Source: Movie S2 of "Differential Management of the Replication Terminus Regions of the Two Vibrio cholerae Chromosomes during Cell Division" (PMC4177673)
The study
V. cholerae has two circular chromosomes. Each has one dif site, where chromosome dimers are resolved, in its replication terminus region. The authors follow these regions by microscopy and a genetic recombination assay, and test the role of MatP, a protein that acts with matS DNA sites to organise the terminus regions.

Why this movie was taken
It shows live cells lacking MatP (matP−), as the counterpart of a wild-type movie (Movie S1). The dif2 locus of chromosome II is fluorescently tagged, probably with yGFP-ParB bound to a parS site beside dif2 (described for the snapshots). Two separate fields are shown side by side. The colours are not explained: green/yellow spots are probably dif2, and red probably the phase image calculated from bright field. Cells grew on 1% agarose at 30°C; spinning-disk images every 30 s, played at 4 frames/s. No clock or scale bar is visible in the frames seen.

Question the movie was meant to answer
Without MatP, where are the dif2 copies in the cell, and how do they move relative to each other and to the cell during growth and division?

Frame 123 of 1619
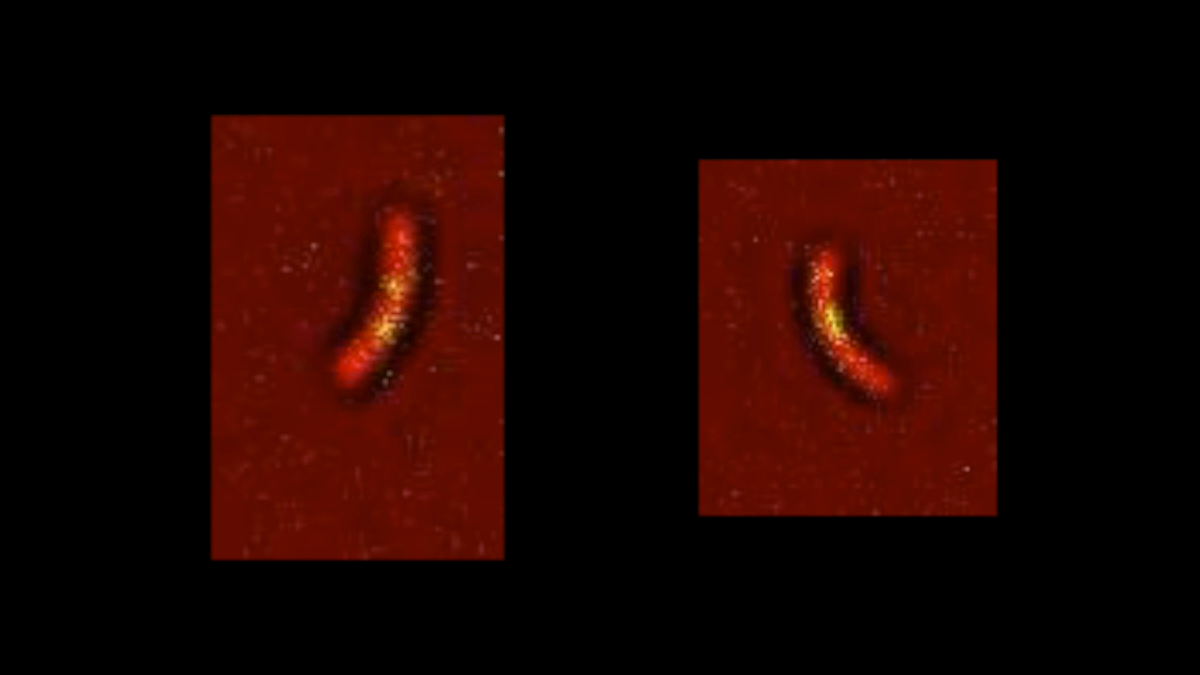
Each Vibrio cholerae cell is a curved rod that must copy two circular chromosomes and deliver one of each to both daughters. Chromosome II starts replicating after chromosome I, and both are known to finish at about the same time, late in the cycle. Replication ends near dif2, where XerC and XerD, activated by the division-septum translocase FtsK, resolve chromosome dimers. Sister dif2 sites therefore need to be near the septum when it forms. In E. coli, MatP binds matS sites, compacts the terminus region and helps hold it at midcell through division proteins. These cells lack MatP, so the movie tests whether dif2 still stays at midcell and how long its sisters remain together.

Both cells are undivided, with no clear constriction. The cell in the left field carries two dif2 clusters (probably yGFP-ParB at parS) on either side of midcell, about a quarter of a cell length apart, so it has probably replicated this region and its sisters have separated before visible constriction. The shorter cell in the right field has one main cluster near midcell, meaning either one unreplicated copy or sisters too close to resolve. The signal is grainy, so faint specks elsewhere need not be loci. One frame cannot show whether the separation lasts or results from losing MatP.

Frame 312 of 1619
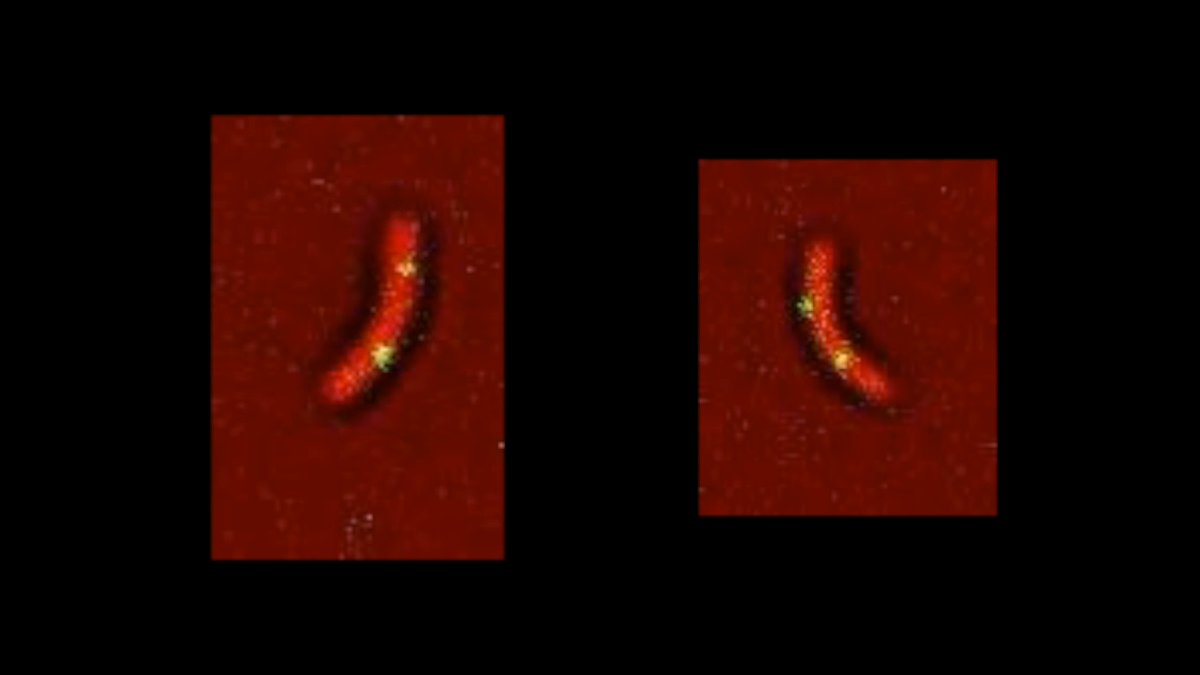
In both cells the sister dif2 regions are now apart, one in each half, although neither cell shows a clear constriction. The right cell's single midcell focus became two: one sister shifted quickly toward one pole while the other stayed near midcell, then followed more slowly the opposite way. They now sit about a third of the cell length from each end and have stayed apart. That spot therefore probably held a region that was just being copied, or unresolved sisters.

In the left cell, which lengthened slightly, the foci came close together near midcell before parting to nearly quarter positions, so the separation I described earlier was not lasting.

Bulk segregation of the chromosomes probably draws dif2 into the future daughters, with little holding the sisters at the division site. That fits loss of MatP tethering, but only the wild-type comparison can show it. Septal FtsK would have poor access to dif2 sites this far from midcell.

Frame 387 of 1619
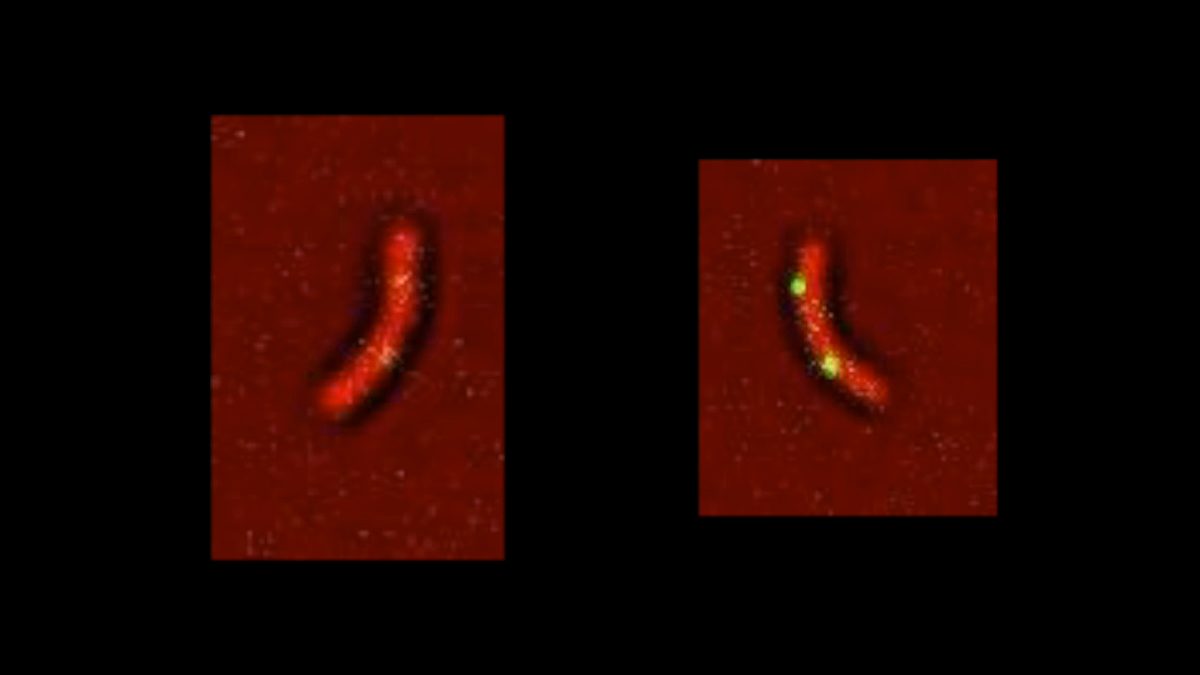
Both cells keep their sister dif2 regions in opposite halves, with no lasting return to midcell and still no clear constriction. In the right cell, the two loci hovered about a third of the cell length from each end for most of the interval; then one stepped quickly toward its pole while its sister barely moved. The gap widened by about a third while the cell lengthened only about 3%, so growth cannot account for it. The sisters therefore seem to move independently, each probably carried by local motion of its own nucleoid, though this single late step could still reverse.

In the left cell, one sister stays about a quarter of the cell length from its pole, while the other slips inward from about a third to nearly two-fifths from its own. Both foci are faint now, but one was bright shortly before, so a change of focus or weak signal is likelier than loss of the locus.

This persistence suggests that, without MatP, little re-gathers separated dif2 sisters before constriction. It does not show whether the future septum will recapture them.

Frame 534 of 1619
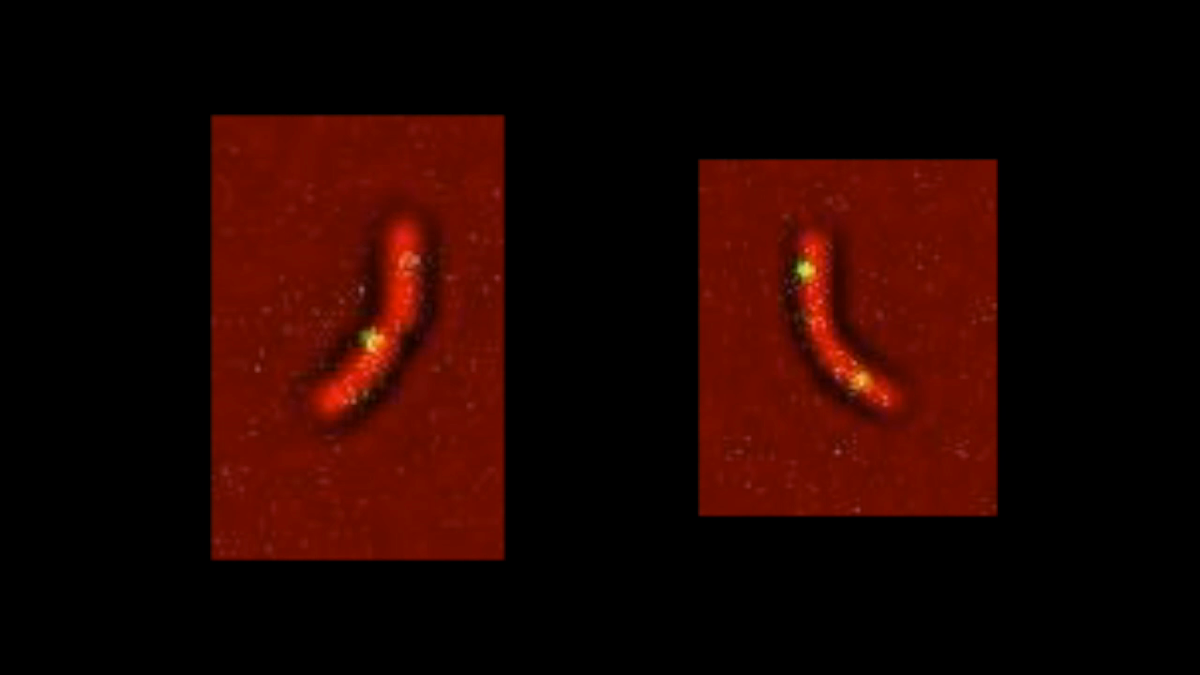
The left cell has begun to pinch at midcell while its sister dif2 regions lie apart, so its septum is closing without holding the pair. The middle narrows to about 70% of the width of the flanks; the right cell shows no such waist. In other work, V. cholerae constricts only in the last tenth of the cell cycle, after FtsK has joined the division machinery (PMC5353653), so FtsK is probably already at this waist. One left sister moved poleward, to just under a fifth of the cell length from its end. The other stayed about a tenth of a cell length from the waist, so the septum has at most one copy close by, whereas dimer resolution needs both. Each focus brightened again at different times, supporting focus or weak signal rather than locus loss.

In the right cell, the two loci first shifted the same way along the cell, so the poleward step I described earlier reversed briefly. One sister then stayed about a fifth of a cell length from its pole, while the other climbed back gradually to a similar distance from its own. The gap widened by about half while the cell lengthened about a tenth. The shared shift qualifies my view of fully independent motion: movement of the whole DNA mass may sometimes carry both sisters, on top of their local motion. The reversal never brought them back together, so bulk nucleoid segregation probably outweighs any remaining hold at midcell.

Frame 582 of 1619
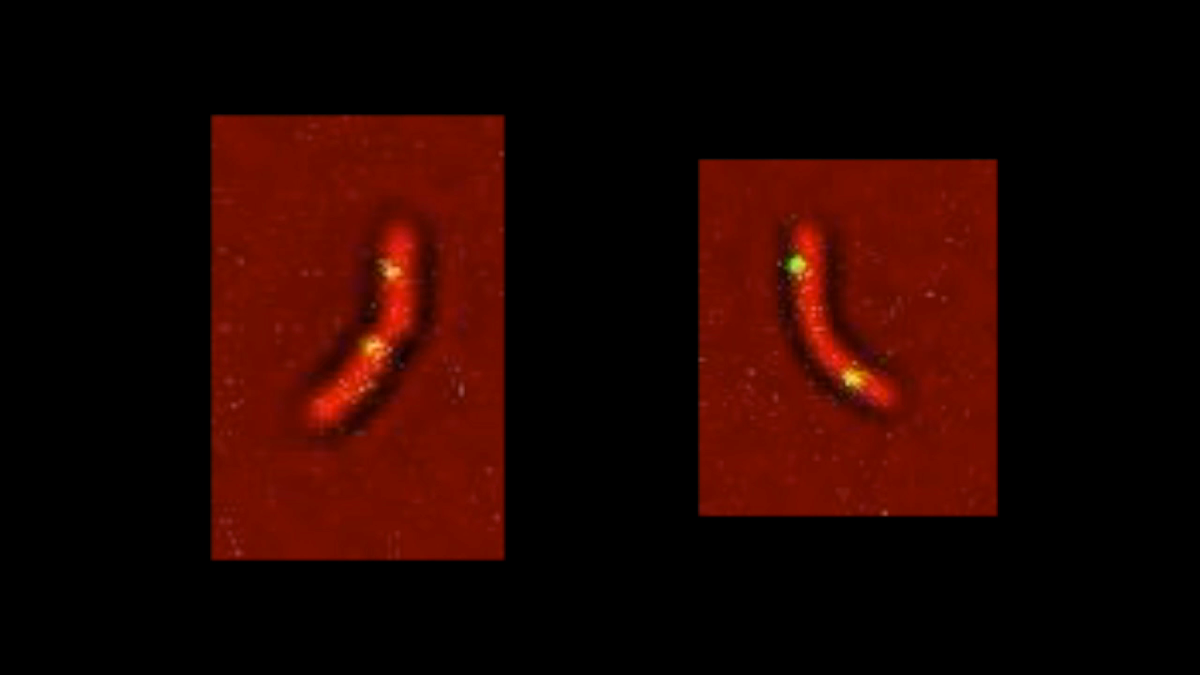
The left cell stays pinched at midcell, and its sister dif2 regions remain on opposite sides of the waist. Its waist-side sister stepped poleward while the other approached the opposite pole, so the gap widened briefly. Both then drifted back, leaving the sisters slightly closer than before and one within about a tenth of a cell length of the waist. This back-and-forth fits a loosely held chromosome region moving with its flexible DNA rather than a steady pull to the poles. The inner sister's recurrent position could reflect residual attachment to the division site, but its partner stays far away, so the pair is not held together. The closing septum therefore finds at most one dif2 copy nearby, whereas FtsK-activated dimer resolution needs both.

The right cell shows no clear constriction and holds its sisters about three-fifths of a cell length apart. The gap barely changes, but both loci shift slightly the same way along the cell and partly back, between roughly an eighth and a quarter of the cell length from their poles. The poleward movement described earlier has therefore reached a plateau; each locus now probably moves with an already segregated nucleoid, and a small shift of the whole DNA mass may carry both.

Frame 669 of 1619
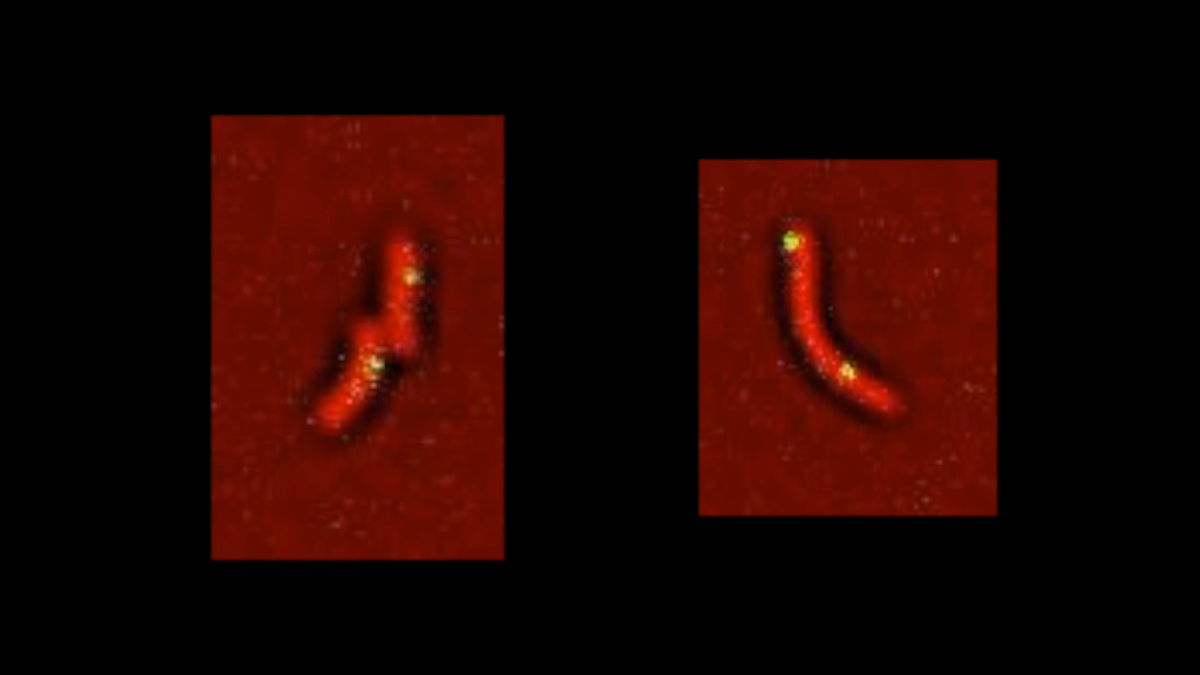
The left cell has divided, and each daughter inherits one dif2 copy. The waist gave way early in the interval: within one image, about half a minute, the halves bent out of line, and their new poles now lie side by side. Final wall splitting after a septum already narrowed for roughly ten minutes explains so sudden a release. Its sister loci stayed in opposite halves up to separation, so losing MatP did not prevent correct partitioning here. In the lower daughter, dif2 began about a quarter of the cell length from the new pole and drifted inward, perhaps as the nucleoid relaxed away from the division site. In the other daughter it stayed about a third of the way from the old pole.

The right cell remains undivided. One sister moved almost to its pole while the other, after a brief poleward excursion, slipped back toward midcell. The plateau was therefore temporary, and this shared shift again suggests movement of the whole DNA mass. Neither sister returned to midcell, consistent with weak septal retention without MatP.

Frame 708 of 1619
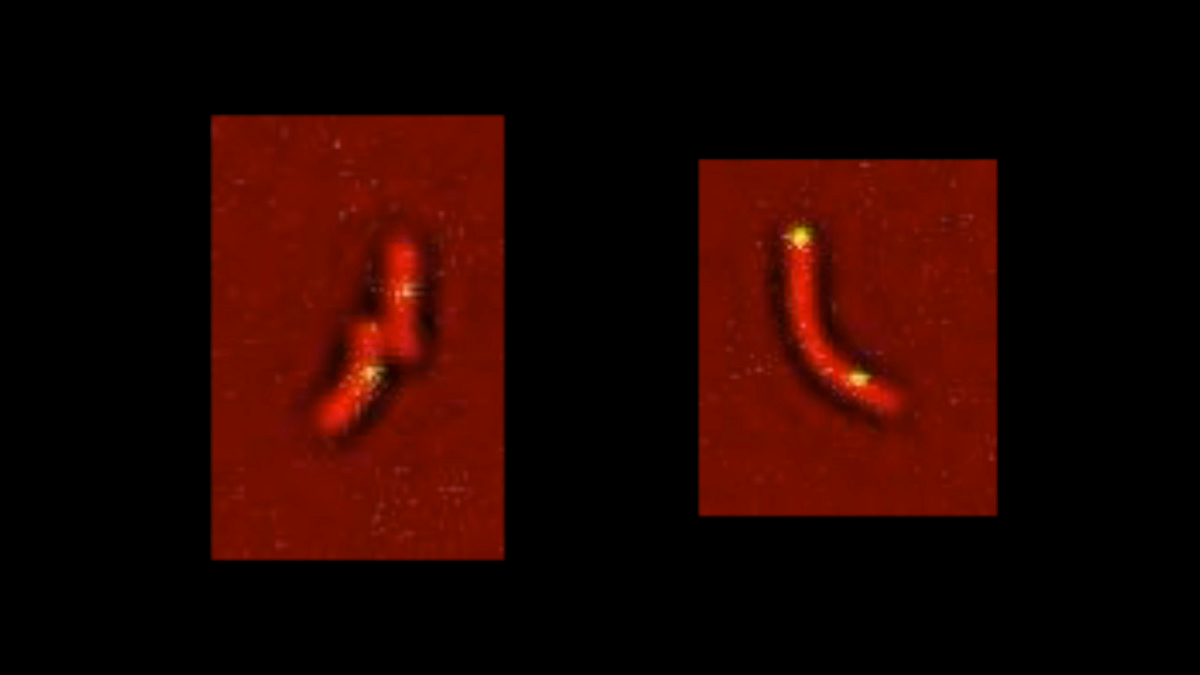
The undivided right cell keeps its sister dif2 regions almost as far apart as the cell allows. One sister stays at its pole, ending at the very tip. The other drifts slowly back poleward by roughly a twentieth of a cell length, partly undoing its earlier slip toward midcell. The cell does not visibly lengthen, so growth does not explain the slightly wider gap; local rearrangement of the nucleoid probably does. The polar sister may be a loose terminus displaced to the nucleoid's edge, or briefly held there, but the movie cannot distinguish these. No clear constriction appears, and neither copy lies where a midcell septum would form.

In the left pair, the daughters barely change, and each keeps a single dif2 focus. The locus wanders slightly around the middle of the lower daughter and moves a little closer to the middle of the upper one. The upper focus fades and returns, again suggesting weak signal or focus. Single foci suggest that neither newborn has yet visibly separated newly copied dif2 sisters.

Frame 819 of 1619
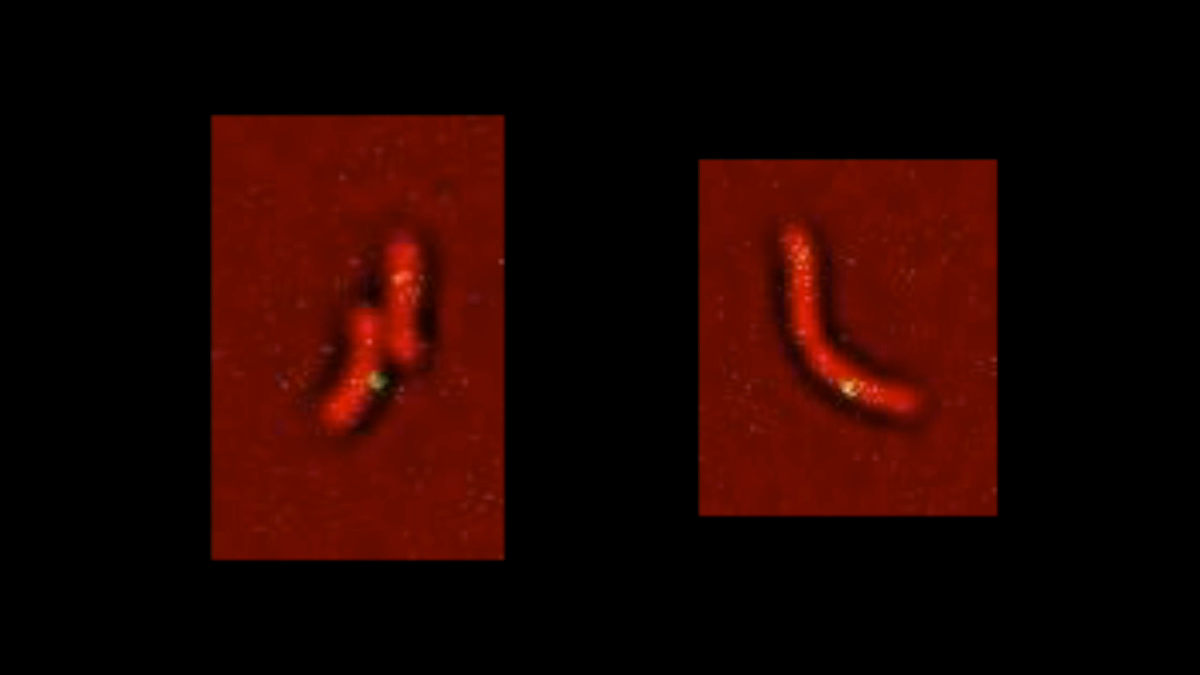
The right cell now begins to pinch at midcell, with its sister dif2 regions about two-thirds of a cell length apart. From about a third of the way through the interval, its middle narrows to roughly three-quarters of the width of the flanks. One sister slips back gradually from roughly a quarter to nearly a third of the cell length from its end. Slight elongation of this end probably contributes, so the shift need not mean active return to midcell. The other sister stayed close to its pole while visible, then faded to faint specks near it; focus or weak signal is likelier than locus loss. Constriction is therefore starting with both copies far from the septum, which argues against septal recapture without MatP.

Each left-field daughter keeps one dif2 focus. In the lower daughter, the locus moved toward the old pole, returned to the middle, then jumped sideways to the cell edge and stayed there. In the upper daughter, it drifted gradually toward the old pole. The terminus probably roams with its nucleoid, unanchored at midcell, though imperfect alignment between fluorescence and phase images could exaggerate the sideways jump. Neither newborn shows separated sister loci.

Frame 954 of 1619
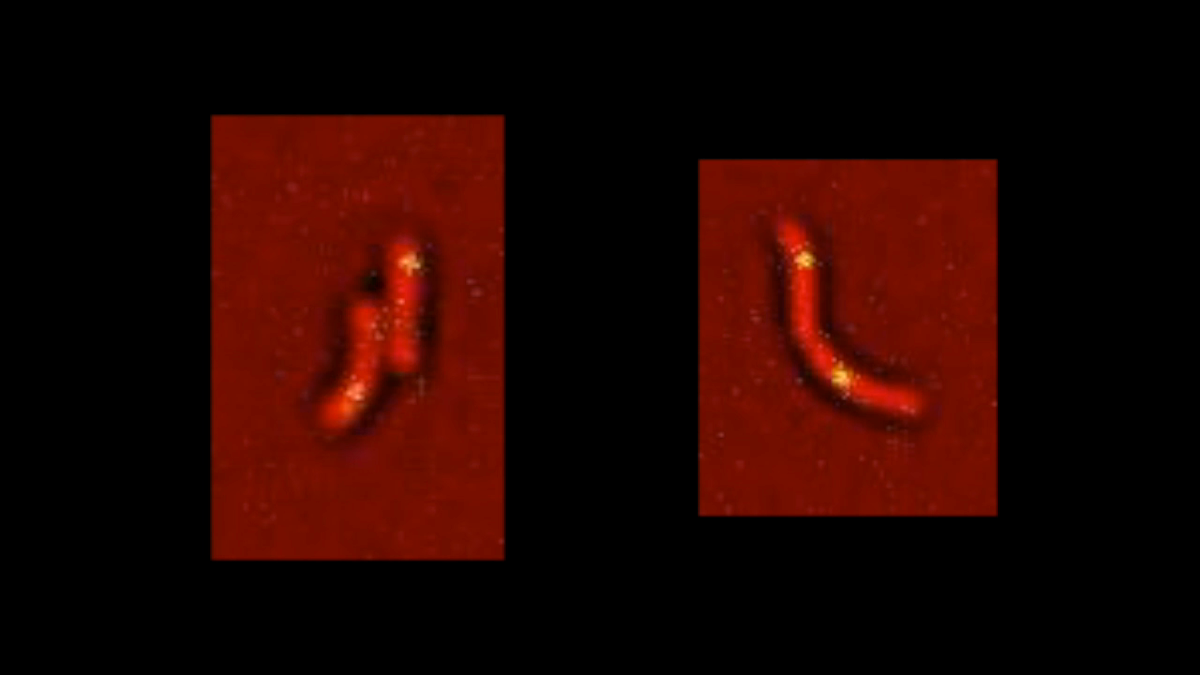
The right cell stays pinched, its waist about three-quarters of the flank width, while both sister dif2 regions slip inward yet stay well inside their own halves. The sister nearest its pole is bright again, so its earlier fading was not locus loss. It drifts gradually from about a tenth to a sixth of the cell length from the tip. Its partner hovers around three-tenths from the other end, then steps toward the waist only near the end, which could reverse. The different timing suggests local relaxation of each nucleoid rather than shared pulling to the division site, and neither copy has reached the septum.

In the left field, both daughters' single dif2 loci move toward their old poles: the upper from about a third to a fifth of the cell length away, the lower from near the middle to roughly a third. Neither settles at midcell, as expected if these chromosomes lack an anchor there, although two cells could do this by chance. The lower locus returns from the cell edge, goes back briefly, then returns again, so its sideways position was not the lasting move I described.

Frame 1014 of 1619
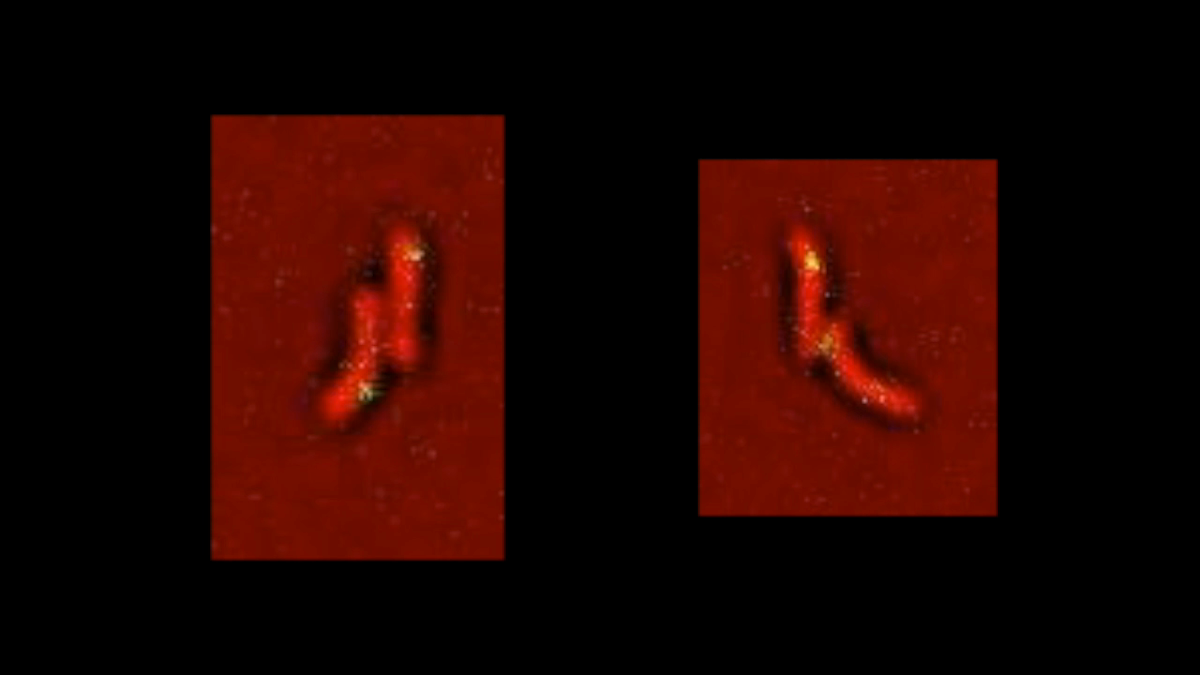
The right cell has now divided too, and each daughter inherits one dif2 copy. The waist sharpened into a bend just beforehand; then, within one image, the halves snapped out of line, leaving their new poles overlapping. As in the left pair, final wall splitting released halves whose septum had been narrowing for some time, here a little over fifteen minutes.

The inward step I thought might reverse instead continued. That sister lay about a tenth of a cell length from the division site before separation and now sits near the new pole of what is probably the lower daughter. Its partner stayed near the opposite old pole, so the septum closed with at most one dif2 copy nearby. Separation suggests no unresolved dimer joined these chromosomes, but cannot show whether one had formed and been resolved earlier.

The left daughters each retain one locus nearer the old pole. The upper one fades and returns without moving appreciably; the lower wanders to the cell edge again. Neither has visibly separated new sisters.

